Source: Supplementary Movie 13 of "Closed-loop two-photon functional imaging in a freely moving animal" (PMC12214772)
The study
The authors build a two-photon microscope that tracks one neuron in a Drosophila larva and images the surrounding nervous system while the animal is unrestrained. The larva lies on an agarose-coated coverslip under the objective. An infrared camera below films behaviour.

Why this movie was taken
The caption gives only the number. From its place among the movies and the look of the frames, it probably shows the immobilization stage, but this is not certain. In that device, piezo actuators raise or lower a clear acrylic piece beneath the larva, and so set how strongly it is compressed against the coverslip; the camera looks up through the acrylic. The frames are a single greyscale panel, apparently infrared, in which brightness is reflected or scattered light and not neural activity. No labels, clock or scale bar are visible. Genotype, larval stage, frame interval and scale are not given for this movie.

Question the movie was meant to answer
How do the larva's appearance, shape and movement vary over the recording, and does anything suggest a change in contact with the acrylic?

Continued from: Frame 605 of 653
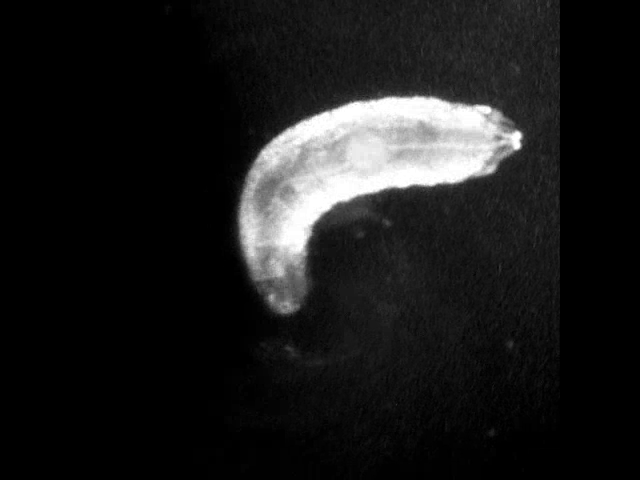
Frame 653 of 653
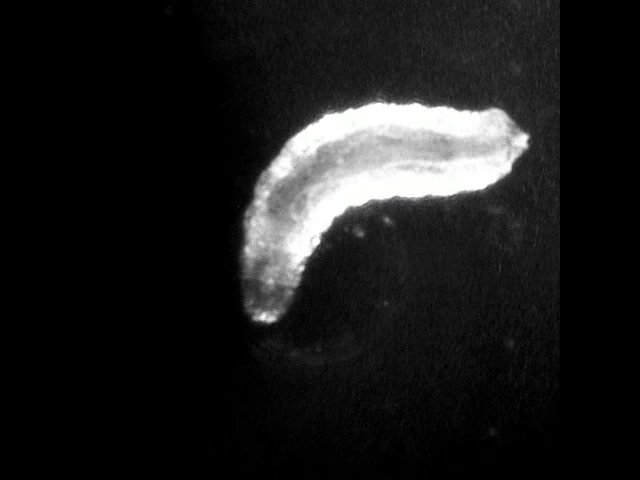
The larva partly undoes its head bend by working the muscles of its front body, which fits an animal freed from most of the load. Up to frame 629 its head swings outward and pushes forward by about a quarter of a trunk width, while the tail moves only slightly backward. Folds bulge briefly on the outer flank of the bend at 629, suggesting that longitudinal muscles there shorten as the inner ones relax. The bend then persists, and by 653 the head has drawn back slightly. This looks like small exploratory or postural movement: no peristaltic wave is resolved, and surface specks hold still.

The trunk widens little, so nothing indicates renewed squeezing; its scalloped margins fit slack cuticle folds. The pale mid-trunk disc fades, returns in place, and is gone by 653, while the front cuticle turns granular and the spiracle branches become hidden. A final wet contact may have broken, but sharper specks nearby make a focus or gap change equally possible, and the flickering weakens my contact-patch reading.

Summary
The larva is a pressurized, nearly constant-volume tube. Its muscles trade width for length or bend it, whereas squeezing from outside widens and lengthens it together by thinning it. It enters view hooked at frame 7, straightens, and takes two forward strides, with contraction waves running from tail to head at about 55 to 59 and 69 to 75. From 87 to 95 it broadens by nearly a third and lengthens slightly, probably as the acrylic flattens it. Release probably begins around 149, steps strongly at 157, and by 185 the body has lost a quarter of its width. Movement then returns: head extension from about 187, a sharp bend by 257, a near U-turn by 295 and crawling on a heading about a right angle to the old one by 349.

Repeated squeezing probably follows, with flat shapes at 357 to 371, 381 to 391, 441 to 455, 471 to 489, 495, 501 to 503, 509 to 513 and 529 to 533, and a partial one at 409 to 415. Between these, the larva becomes shorter and narrower, as cuticle elasticity probably restores its depth. After the last release, by 541, it bends its head from about 564 and partly unbends by 653.

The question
The movie answers this partly. Changes in shape and movement are clear: bending at 7, 257, 295 and 605, crawling before 87 and by 349, and at least nine alternations between short-narrow and long-broad states. A change in mechanical load is probable. The best evidence is 439 to 441, where width and length increase together while surface specks hold still, and 533 to 541, where both decrease by about a quarter. A bright rim, at the body margin when the larva is flat, moves inward to a small ring as it narrows (149 to 201), and similar small rings appear after the releases at 403 and 543, as a shrinking contact patch would. Free bending and crawling at 257 to 349 argue against firm clamping then. Granular texture and the pale disc are weaker evidence, since wetting, focus or lighting could alter them. Acrylic position, body depth and force were not seen, so contact itself remains an inference.

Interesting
1. After releases in the repeated series (376, 404, 461, 517, 550) the larva stays short and blunt, about 15 to 20 per cent shorter than when crawling at 349, instead of extending. This could be sustained defensive contraction or slow elastic and fluid recovery. Confidence is moderate in the pattern, low in the cause. Muscle calcium imaging, or comparing larvae with silenced motor neurons, would separate them.

2. Bending follows two long releases (by 257 and from 564), toward opposite body sides, but crawling resumes only after the first. Unloading may trigger exploration, and repeated squeezing may suppress crawling. In other larvae, greater external pressure made forward peristalsis less frequent and backward peristalsis more frequent (PMC13006524); no backward wave was resolved here. Confidence is low, with one animal and a movie that ends early. Logged, repeated compressions with uncompressed controls and silenced touch or stretch receptors would test this.

3. The tracheal trunks run straight and sharp when the body is flat (441), then bow and blur as it recovers (541). They might serve as an internal strain gauge, and load might impair gas exchange. Confidence is moderate for the association, as focus also matters, and low for respiration. Calibrated force with side-view imaging and respirometry would test it.

